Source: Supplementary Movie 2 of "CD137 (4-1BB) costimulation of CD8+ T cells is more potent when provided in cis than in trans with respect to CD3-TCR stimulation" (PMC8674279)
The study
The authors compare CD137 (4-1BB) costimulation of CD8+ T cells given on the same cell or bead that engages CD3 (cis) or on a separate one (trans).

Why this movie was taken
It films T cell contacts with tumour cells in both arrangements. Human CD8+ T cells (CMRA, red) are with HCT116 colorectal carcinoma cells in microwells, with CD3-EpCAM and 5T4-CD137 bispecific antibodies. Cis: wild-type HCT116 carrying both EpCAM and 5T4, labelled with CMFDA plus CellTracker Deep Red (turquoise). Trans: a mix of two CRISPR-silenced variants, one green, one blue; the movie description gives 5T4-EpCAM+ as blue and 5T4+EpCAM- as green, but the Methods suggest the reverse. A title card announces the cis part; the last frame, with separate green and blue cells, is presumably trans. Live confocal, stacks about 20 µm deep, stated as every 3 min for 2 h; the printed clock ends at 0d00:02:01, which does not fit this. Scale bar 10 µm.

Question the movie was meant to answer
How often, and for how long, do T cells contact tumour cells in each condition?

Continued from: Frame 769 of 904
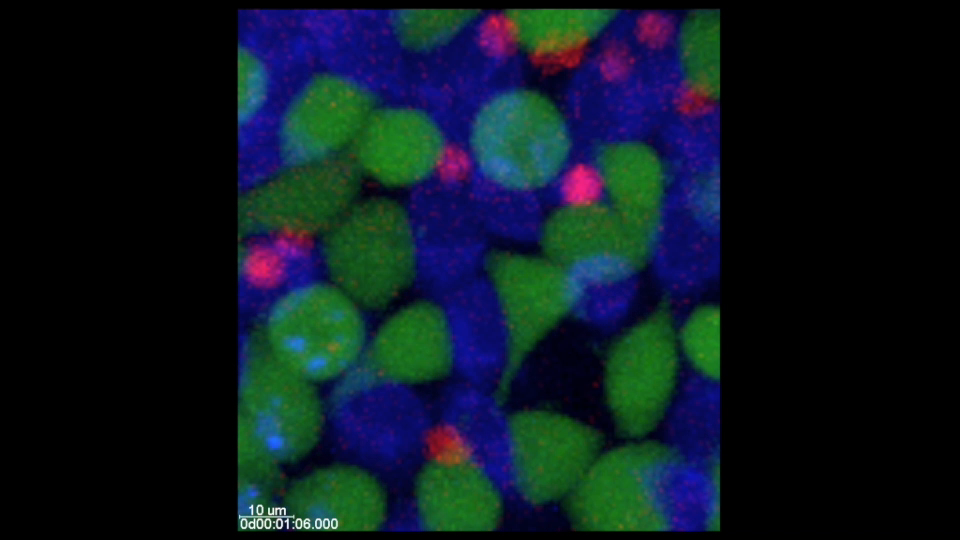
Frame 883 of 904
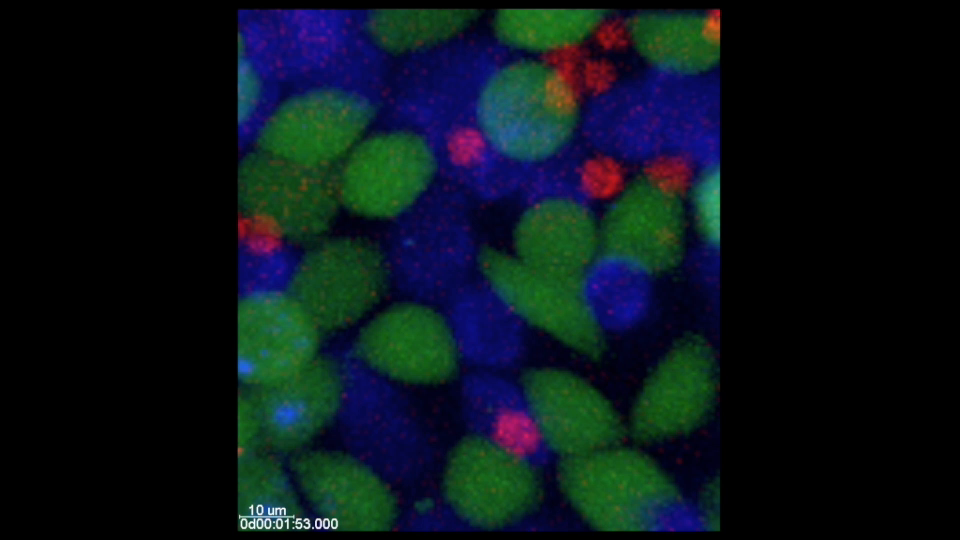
In trans, T cells dwell on Deep Red cells yet keep scanning nearby CMFDA cells. The T cell beside the rounded two-dye tumour cell remains over the Deep Red sheet throughout, for 47 images (about 47 min if the recording lasted 2 h), while a CMFDA neighbour draws away. This fits contact sustained by CD3, the card's assignment, though it would lose that CD137 partner. The bright T cell below flattens against a CMFDA cell, throws out lobes toward it, one of them apparently detached at times before rejoining, then moves over it and rounds up beside it, all within a few micrometres, more like alternating signals than one fixed bridge. Another slides off a CMFDA cell onto a Deep Red cell about 13 µm away, lengthens, and rounds up touching CMFDA cells. The upper group, first flattened along a CMFDA border, spreads onto the two-dye cell.

That cell stays round and intact, so prolonged rounding has not led to visible lysis. A compact Deep Red cell, about 12 µm across and round from start to end, is uncovered as a CMFDA neighbour moves off it. Meanwhile Deep Red cells draw apart and the cell-free area roughly doubles, from about 4% to 8-10%. Weakening adhesion or drift of the imaged depth could explain this; nothing ties it to a T cell hit.

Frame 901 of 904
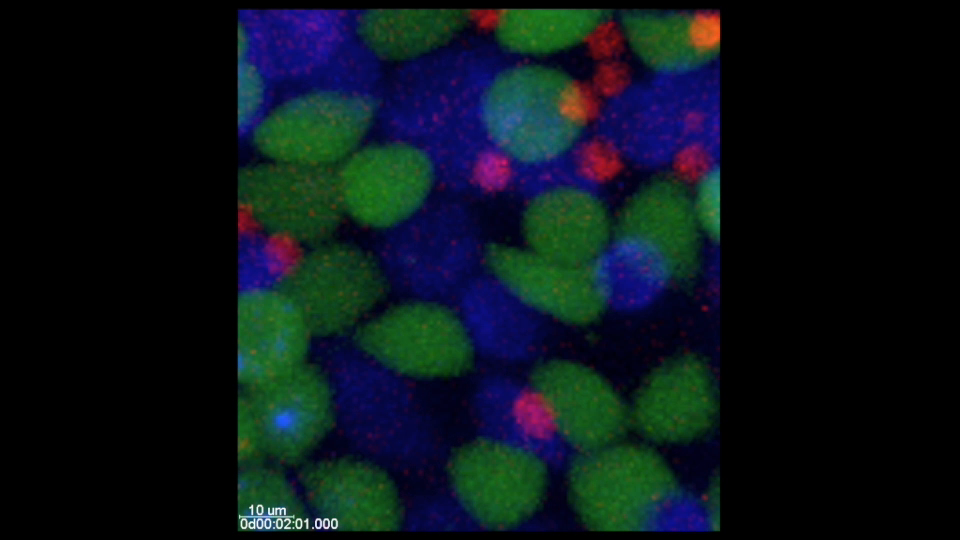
The trans recording ends with T cells still scanning at mixed borders, and a departure from one signal partner is short. The T cell beside the rounded two-dye tumour cell slides over the Deep Red sheet to that cell's lower margin, so its Deep Red contact persists while it moves. The bright T cell below edges about 3 µm off a CMFDA tip onto the sheet, while the one lowest in the layer moves about 5 µm to overlap a CMFDA cell at a Deep Red border, where it could meet both antigens. Another slides off a CMFDA cell onto Deep Red cells, and one from the upper group apparently crosses a CMFDA cell to its far edge within a few images, as expected if CD137 ligation alone gives little stop signal, though this is one cell.

The two-dye cell and the compact Deep Red cell stay intact. The latter shifts onto a CMFDA neighbour as an adjacent tapered CMFDA cell retracts its end, probably tumour-cell motility without T cell attack. Gaps in the layer persist, at roughly a tenth of the field.

Both arrangements thus show brief and longer contacts, and trans shows no clear killing. These single fields cannot rank contact frequency or duration, nor show whether CD137 signalled.

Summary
CD8+ T cells read two bispecific-supplied signals through contact: CD3 engagement, which can trigger the synapse and killing, and CD137 clustering, which in other work supports survival and cytokine production. In cis (frames 161–449, 121 images), every carcinoma cell offers both. The T cells mixed anchored contacts with crawling and serial revisits; the brightest repeatedly left and rejoined two intact tumour cells. One carcinoma cell very probably divided (frames 243–251). The tumour layer then lost much of its cover, and two CMFDA-rich cells lost dye, one with a T cell against it near frame 449: the only plausible killing, unresolved from loss of imaged depth.

In trans (frames 613–901, 121 images), CD3 and CD137 targets lie intermixed, so a T cell can bridge both or alternate over short distances. One bright T cell seemed to alternate between them around frames 769–883, and others moved along mixed borders until the end. No clear trans killing appeared. Dyes report position, not signalling.

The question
The movie answers partly. It shows that T cells contact tumour cells often, with brief and long encounters in both arrangements. In cis, one T cell stayed on a tumour cell for about 43 images (frames 347–449), while others left within a few (189–311). In trans, one dwelt over Deep Red cells for 47 images (769–883), and junction-seeking and short departures appear at 613–655 and 901. An image stands for about 1 min if each recording lasted 2 h, but 3 min if the stated interval holds, so durations are uncertain threefold. I cannot rank frequency or duration: there is one field each, and projected overlap can mimic touching. The disputed variant labels also leave uncertain which trans contacts carry CD3 stimulation.

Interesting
First, T cells travelled or regrouped together: a trans pair crossed onto a CMFDA cell by frame 655 and left together by 769. T cell–T cell adhesion could share signals or simply reflect crowding. Confidence in the joint movement is moderate, in its cause low. LFA-1/ICAM-1 blockade with 3D tracking would test it.

Second, the cis layer opened far more than the trans layer: cell-free area rose from about 3% to a third of the field in cis, but from about 3% to a tenth in trans. Detachment, T cell products or killing could do this, but cells also dim and shrink as if the imaged depth slid off them. Confidence is high for the change, low for cause. Deeper stacks, a chromatin marker and controls without T cells or bispecifics would separate these.

Third, CMFDA-rich cis cells lost dye while most neighbours kept theirs, one with a T cell against it and one with none touching (frames 345–449). In other solid-tumour cultures, sublethal damage from successive cytotoxic T cells adds up (PMC8410835), so an earlier visitor cannot be excluded. Confidence is moderate for the loss, low for killing. A caspase reporter and viability dye would decide.

